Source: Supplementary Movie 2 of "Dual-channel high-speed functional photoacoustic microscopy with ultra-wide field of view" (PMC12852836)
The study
The authors build a photoacoustic microscope in which two facets of one spinning hexagon scanner steer two laser beams and the returning sound waves, and test it on mice, zebrafish and glassfrogs.

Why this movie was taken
To image a treated and a control animal together. Two anaesthetised BALB/c mice (isoflurane, 37 °C) are imaged, right ear of Mouse 1 (M1, left) and left ear of Mouse 2 (M2, right). Contrast is haemoglobin in blood, without added label; excitation at 532 and 558 nm gives oxygen saturation, coloured 20 (blue) to 100 (red). One mouse has three cycles of 2 min normoxia (21% oxygen) then 30 s hypoxia (3%); the other stays in normoxia. The main text says M1 is challenged, but the supplement's caption says M2. Below, average saturation (%) of each ear is plotted against time (axis 0-15 min; M2 red, M1 the other trace). A full field takes about 15 s. Scale bar probably 2 mm, as in the matching figure.

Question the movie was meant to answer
How does blood oxygen saturation in each ear behave over the recording, and do the two animals differ?

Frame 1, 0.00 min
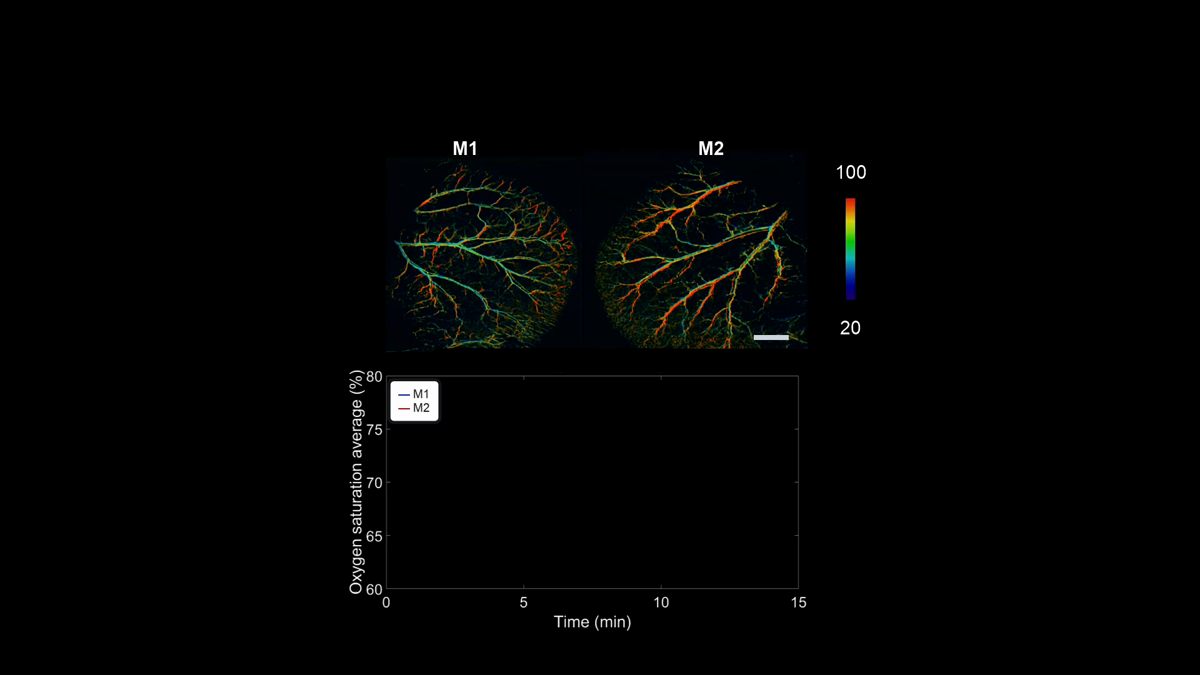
Red blood cells are carrying oxygen through the ears of two anaesthetised mice, and their haemoglobin supplies both the contrast and the saturation readout, because oxy- and deoxyhaemoglobin absorb the two wavelengths differently. In a mouse ear, arteries enter at the base and branch toward the margin, capillaries release oxygen to skin and cartilage, and veins return alongside the arteries. Saturation therefore depends on lung loading, blood flow and tissue consumption. Breathing 3% oxygen should lower alveolar oxygen, and desaturated blood should reach the ear within seconds; restored oxygen should reload haemoglobin. The text and caption disagree about which mouse is challenged, so the responses must identify it.

At this opening time point both vascular trees are filled with blood, presumably in normoxia. M1's main trunks read mostly around 60–65%, possibly venous, while many of its finer branches read above 90%. M2 has more large highly saturated vessels, several running beside less saturated partners, as expected of artery–vein pairs. This contrast may reflect which vessels are captured rather than poorer oxygenation of M1, and values in the finest vessels may be noisy. No averages are plotted yet, so neither ear has a measured baseline.

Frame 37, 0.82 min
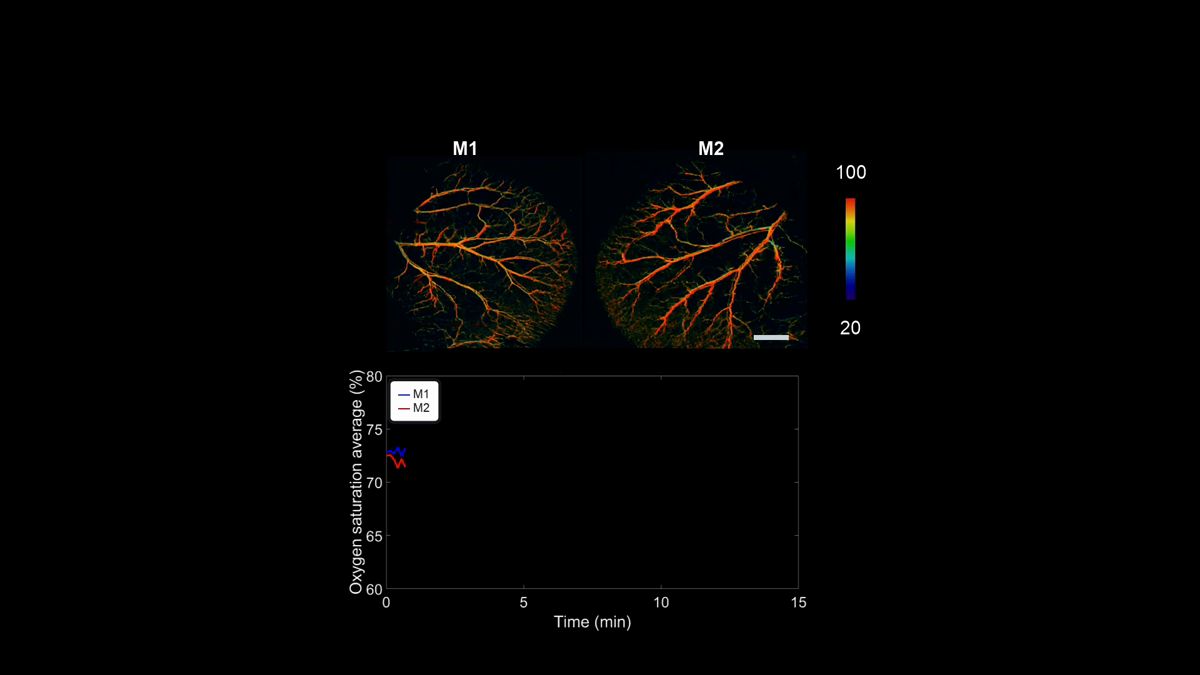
Neither ear desaturates, so nothing here indicates hypoxia, as expected within the first 2 min of normoxia. The blood in M1's main trunks instead appears to gain oxygen, from roughly 60–65% to about 90% on the map. The central trunk rises first, and the lower one stays near 75% until about 0.6 min. M2's less saturated trunks rise too, with a few low vessels remaining near the ear base.

If real, this could be warming or settling anaesthesia opening the ear vessels, so that faster flow gives up less oxygen and venous blood returns more saturated. However, the plotted averages do not rise: M1 stays near 73%, and M2 slips from about 72.5% to 71.5% with fluctuations of similar size. Because both maps shift together, a drift in the two-wavelength calibration is an alternative. M1's low opening trunk values are therefore weak evidence that those trunks are veins. The plotted baselines are similar, and the challenged mouse remains unidentified.

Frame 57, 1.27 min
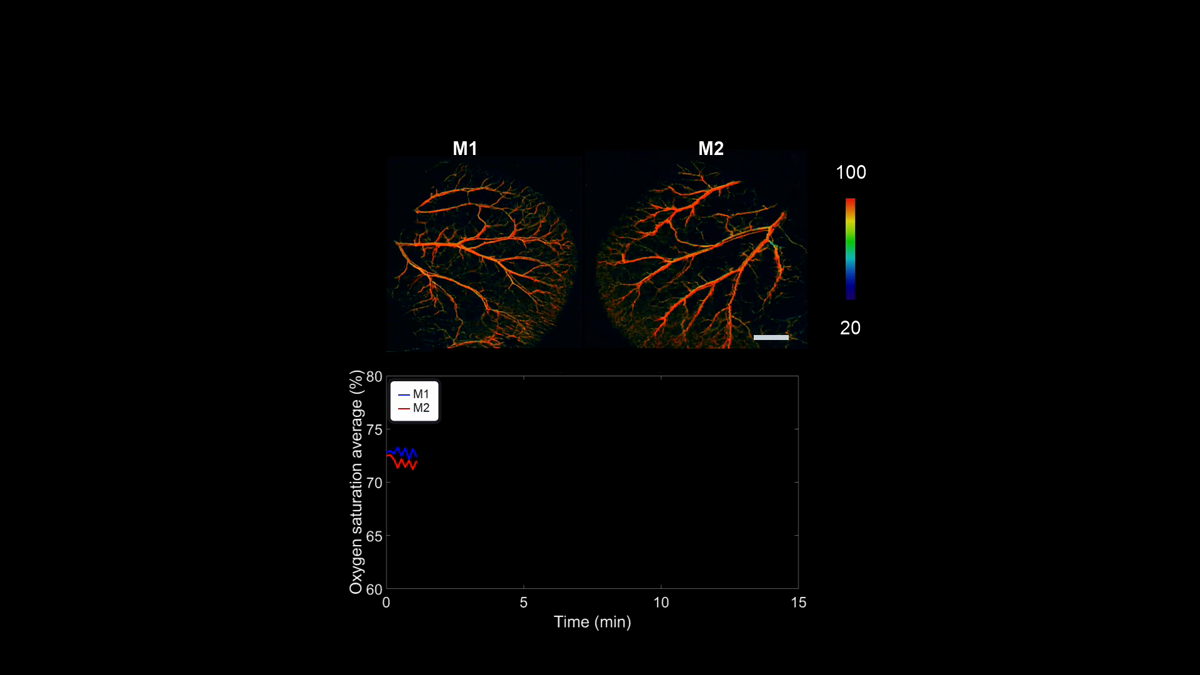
Both mice still carry well-oxygenated blood through their ears, with no desaturation by about 1.1 min on the plotted axis, consistent with the first normoxic period. On the map, M1's central and lower trunks drift only two or three points higher, to about 93–94%. M2's large vessels change little, and its low-saturation vessels near the ear base persist. The averages do not follow this drift: M1 stays at about 72.3–73.2% and M2 at 71.3–72.2%, so better tissue perfusion remains unproven and M2's earlier decline has not continued.

Each average alternates from one point to the next, about 8 s apart, and the two traces move in opposite directions. Vasomotion, the rhythmic contraction of arterioles, can have periods of roughly ten seconds or more, so a 16 s cycle is not too slow for it, but two separate animals would be unlikely to stay locked in antiphase. Alternating scan direction is a likelier cause. A hypoxic fall must therefore clearly exceed this roughly 1-point ripple.

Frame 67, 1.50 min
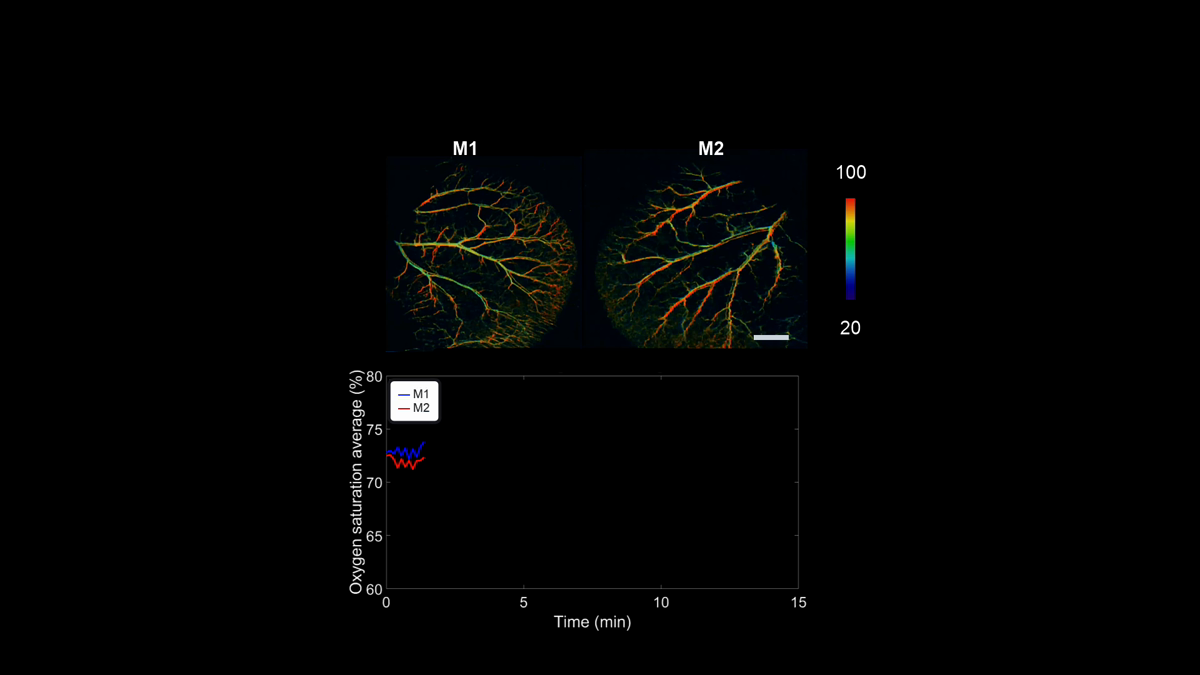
Neither mouse is convincingly desaturating, even though the blood in the large vessels of both ears suddenly reads lower. M1's central and lower trunks fall from near the top of the scale to roughly 82% and 73%, while many of its finer branches stay high. M2's trunks near the ear base also drop, leaving lower and higher strips side by side. At the fork near the base these are two separate parallel vessels, as in an artery–vein pair, although elsewhere slight misalignment of the two wavelength images could split one vessel.

The fall appears in one update, in both animals, before the scheduled first hypoxia, and the averages rise instead, M1 to about 73.8% and M2 to about 72.3%. Slower flow would let tissue extract more oxygen and lower venous saturation, but two separate mice would be unlikely to do this together unless they shared a cause such as anaesthesia or temperature. A shift in the two-wavelength measurement is likelier. M1's partial return toward its opening pattern makes the earlier trunk rise look more like measurement drift than vasodilation. The challenged mouse remains unidentified.

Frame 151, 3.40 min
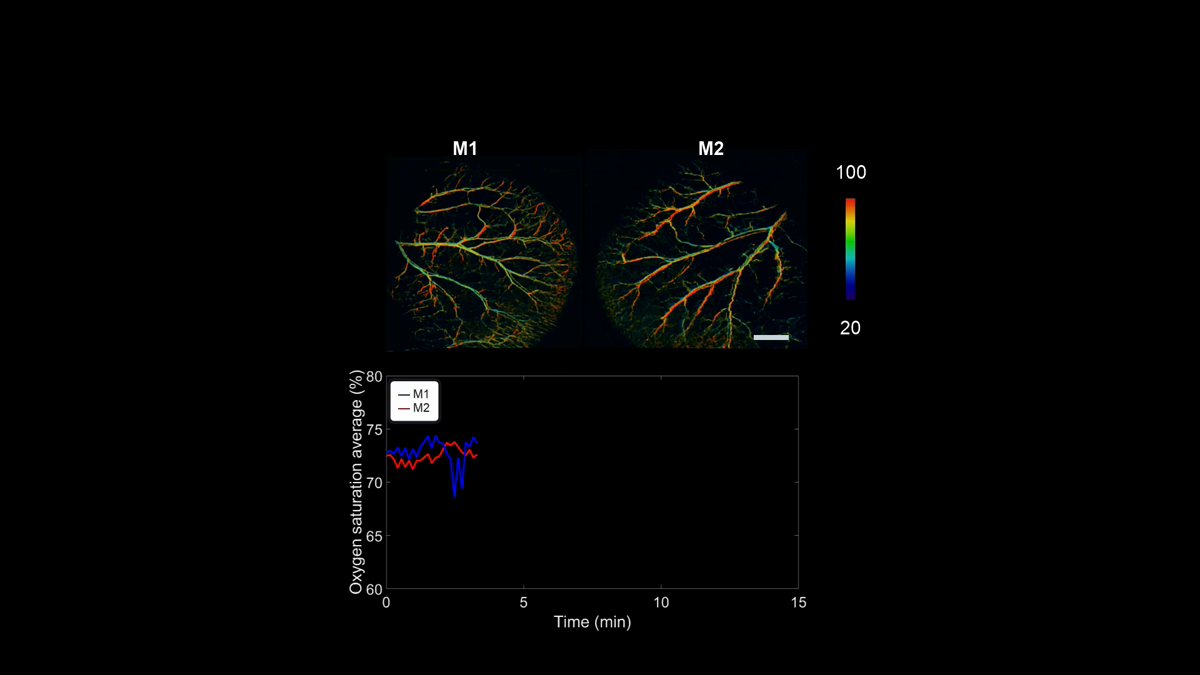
M1's blood briefly loses oxygen and reloads, the first change that fits the 2 min normoxia, 30 s hypoxia schedule. Its average slips after about 2.1 min on the plotted axis, falls from about 74% to 68.7% near 2.5 min, rebounds to about 72%, dips to 69.4%, then returns to about 73.5–74% by 2.9 min. M2 instead rises slightly to 73.7% before settling near 72.5%, which favours the main text: M1 is the challenged mouse.

Low alveolar oxygen would send poorly loaded red cells to the ear, while tissue extraction leaves veins lowest; in mouse brain, breathing 3% oxygen lowered saturation in arteries and, more strongly, veins (PMC9110749). Known mouse circulation times of seconds explain the quick recovery once haemoglobin reloads; the mid-dip rebound may be scan-related.

The vessel map adds little to this evidence. M1's central and lower trunks drop to about 50%, but M2's trunk at the ear base falls almost as far, to about 58%, and both reach their minimum in the same update, although M2's average does not fall. Much of the trunk change is therefore probably a shared measurement shift, and it cannot show which of M1's trunks are veins. M1's fine branches at the outer margin stay above 90%, so arterial desaturation is not visible. M2's paired vessels near the base behave more informatively: one stays at about 83–91% while its partner falls to about 53%, as an artery beside a vein would read.

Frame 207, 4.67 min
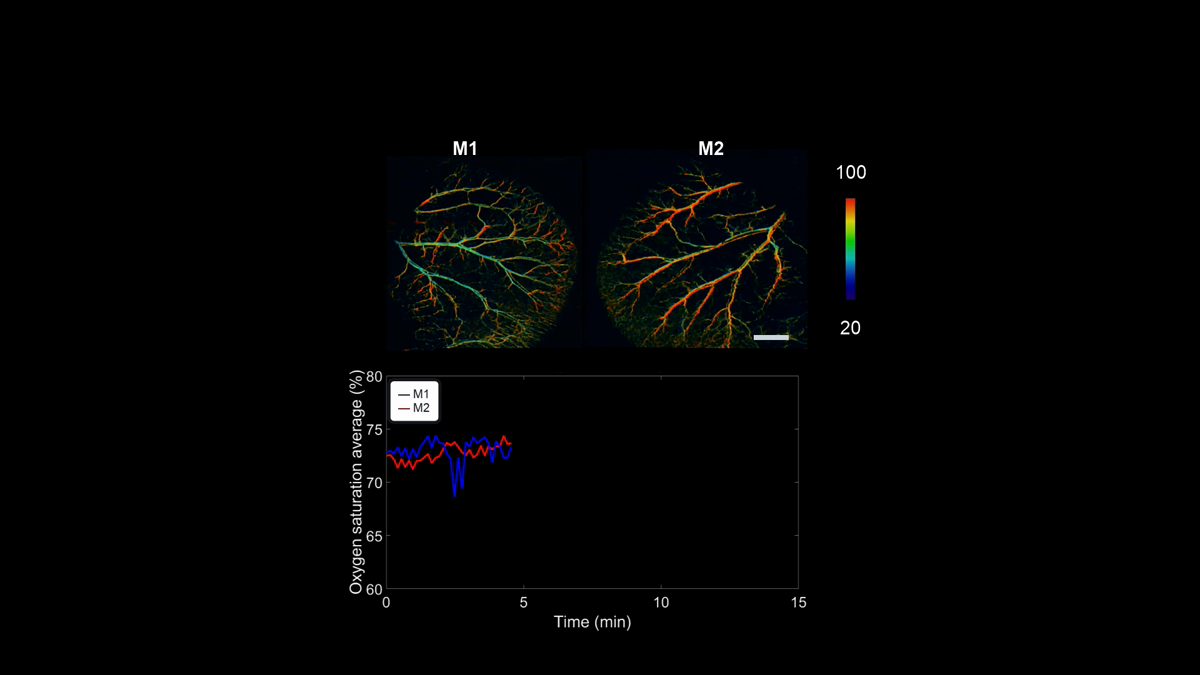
M1's blood stays fairly well oxygenated, as expected in the normoxia before a second hypoxia scheduled for about 4.5 min, but its larger trunks lose saturation again. The central and lower trunks fall to roughly 58% and 53% by about 3.8–4.3 min, then partly recover to about 70% and 60%, while many finer branches stay high. If the trunks are veins, slower flow after the challenge could let ear tissue extract more oxygen without poorer loading in the lung.

M1's average barely follows: it dips from about 74% to 72% near 3.9 min on the axis, rebounds, dips to 72.3%, and ends near 73.3%, close to its ripple and well short of the 68.7% trough. M2's trunks dim at first too, so a shared measurement shift may contribute again. From about 4 min, however, they brighten while M1's stay low, and M2's average creeps up to about 73.6–74.3%, above M1's. Part of M1's trunk fall is therefore not shared, and a mild change of flow in that ear remains possible.

Because this trunk fall comes in scheduled normoxia, low trunk readings alone cannot signal hypoxia. No second hypoxic response is evident yet.

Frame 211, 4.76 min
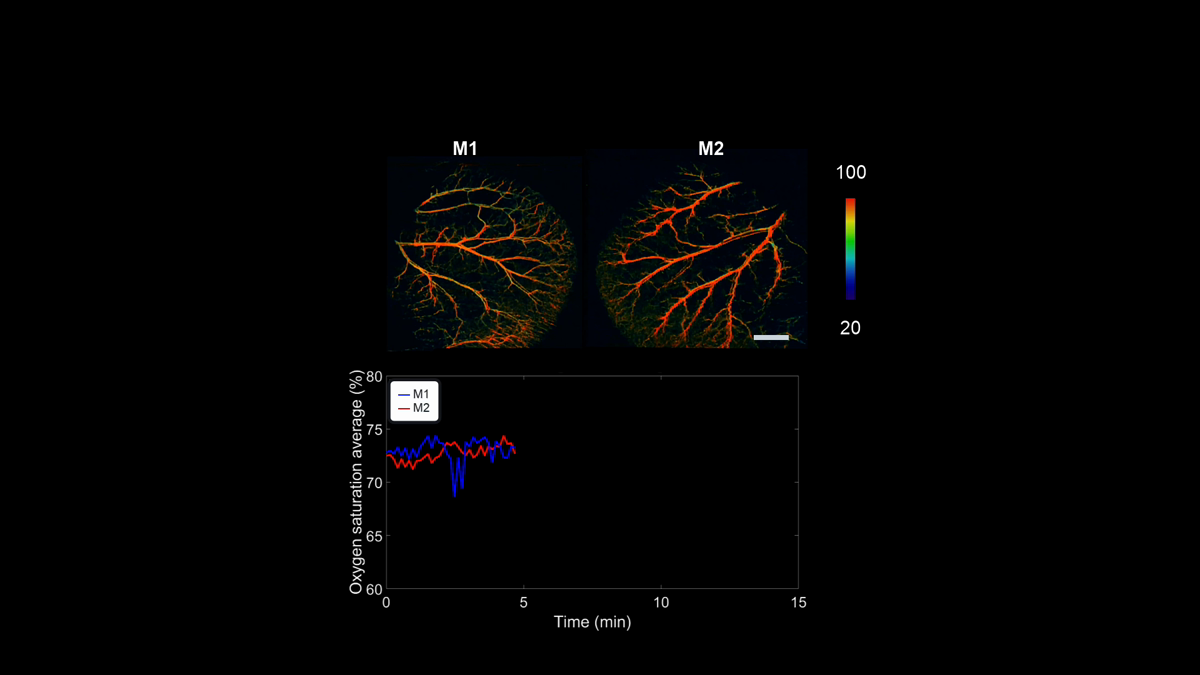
Neither ear shows a second hypoxic fall, although the schedule places this moment inside the 4.5–5 min challenge. Poorly loaded red cells should lower saturation, but in a single update M1's central trunk jumps from about 70% to 94% on the map, and the lower trunk follows almost as completely, from about 60% to 91%. M2's remaining intermediate vessels also rise, leaving only small lower stretches near the ear base.

Sudden dilation could speed flow and return less-deoxygenated blood through veins, but two separate mice would be unlikely to do this together. M1's average stays near 73.3%, and M2's slips from about 73.7% to 72.7%, within its ripple and opposite to its map. A shared shift in the two-wavelength measurement therefore fits better than reoxygenation, and this abrupt reversal weakens my slower-flow explanation for M1's preceding trunk fall. The challenge may be running late or not yet visible, so M1's earlier dip remains the only evidence for which mouse is challenged.

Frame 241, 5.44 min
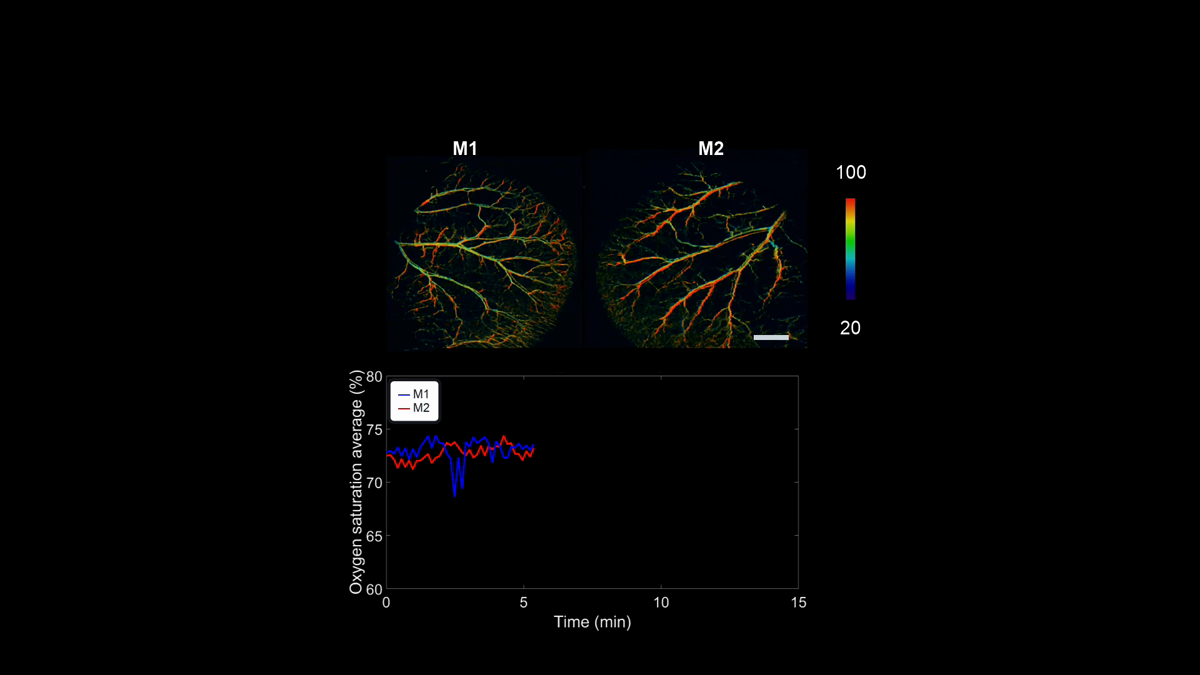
Both ears' larger vessels read less oxygenated again, but neither mouse shows a systemic fall like M1's first dip. The shift builds gradually from about 5.1 min, then steepens in the last update. M1's central trunk drops to about 84% and its lower trunk to about 73%, while many finer branches stay high. In M2, strips near 55–70% reappear beside highly saturated vessels, most clearly near the ear base. The basal pair again reads about 70% in one vessel and 91% in its partner, as expected of deoxygenated venous blood beside an artery; misaligned wavelength images remain possible where the strips are not separate vessels.

If 3% oxygen were poorly loading red cells, arterial and venous saturation should both fall and lower the average. Instead, M1 stays near 73–73.5%, and M2 dips to about 72.1% before recovering to 73.2%. Two mice shifting together again favours a shared measurement change, probably with vessels of intermediate saturation affected most.

The plot has now reached about 5.35 min, past the scheduled second hypoxia, even allowing for the lag of the first dip. The challenge was therefore delayed, or M1's single dip is weaker proof of hypoxia than I thought.

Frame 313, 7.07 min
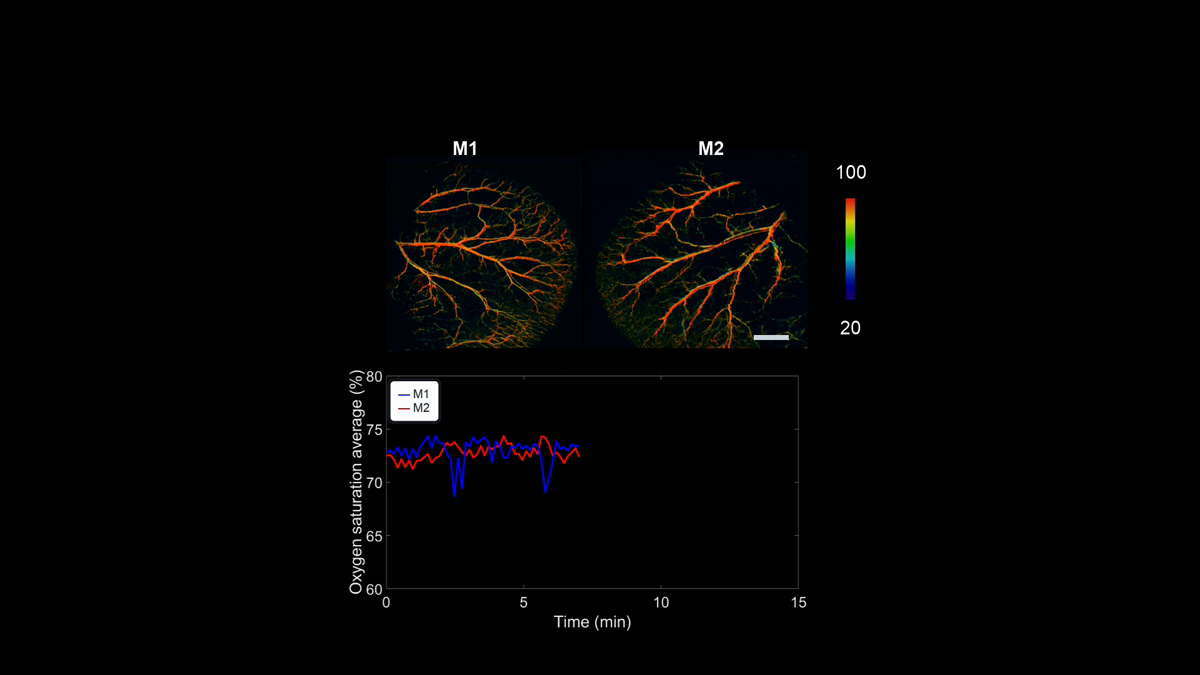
M1's blood loses oxygen and reloads a second time, strengthening the case that M1 is the challenged mouse. Its average leaves about 73.5% near 5.5 min on the axis, falls to 69% near 5.8 min and recovers by about 6.2 min, nearly matching the first dip's depth. Less oxygen loading onto red cells in the lung should lower saturation throughout the ear, and recovery within about half a minute fits rapid reloading and circulation.

M1's trunks reach about 50–55% and many finer branches also drop, but branches at the outer margin stay above 90%. M2's trunk at the ear base falls to about 60% at the same time, yet M2's average rises to about 74.3% before settling near 72–73%. M1's map falls about as far as M2's change would predict, so the trunks do not separate the challenged animal from a shared measurement shift; the averages do. Both ears then climb back, ending with another joint step to about 90% or more in most trunks, while their averages barely move, as at 4.76 min.

The two dips are about 3.3 min apart rather than 2.5, so the second challenge was probably late.

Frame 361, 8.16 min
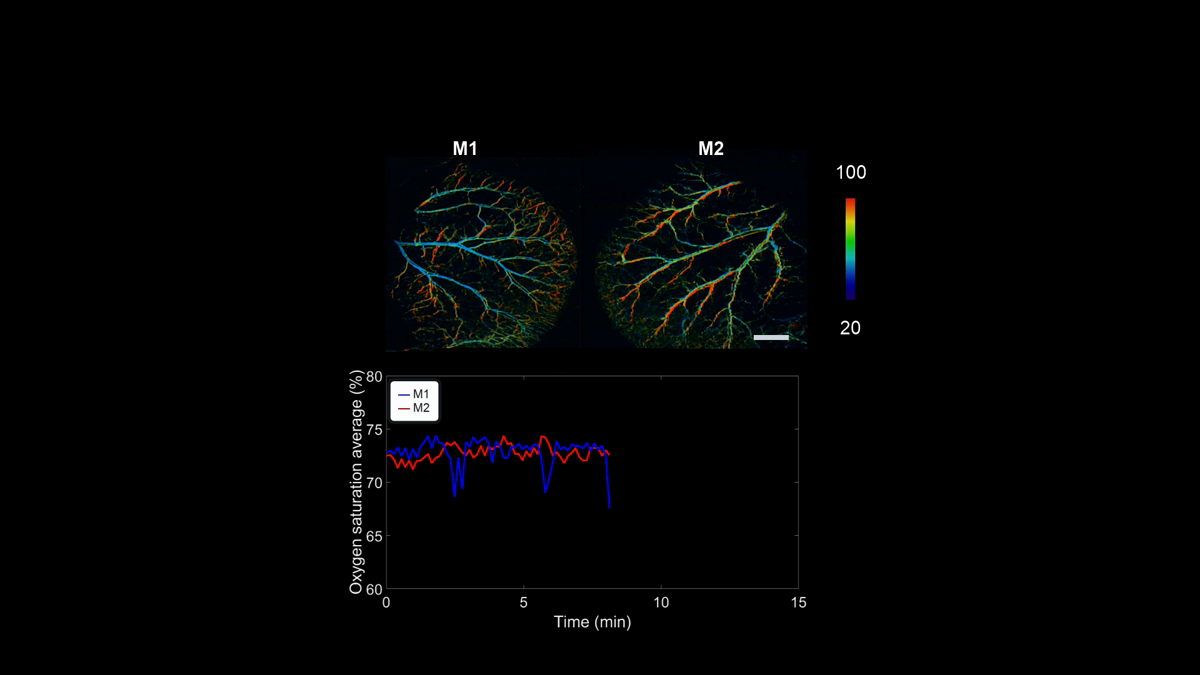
M1's blood begins a third and deepest desaturation, reinforcing M1 as the challenged mouse. Its average holds near 73–73.5% until about 7.85 min on the axis, then drops to about 67.7% within roughly 15 s, while M2 stays near 72–73.3%. Such a fast fall fits poorly loaded red cells leaving the lung and reaching the ear; no recovery is visible yet. It starts about 2.4 min after the second fall began, close to the scheduled 2.5, so only the second challenge seems to have been late.

M1's trunks slide from above 90% to about 58% while the average is still near its baseline, then reach about 48%, and vessels toward the lower margin fall too. Marginal branches elsewhere stay above 90%, which uniform arterial hypoxia would not predict, so those fine-vessel values may be noisy or limited by the top of the scale. M2's larger trunks also fall, to about 62–74%, without an average dip. The slow early slide is therefore probably shared measurement drift, with M1's hypoxia added at the end.

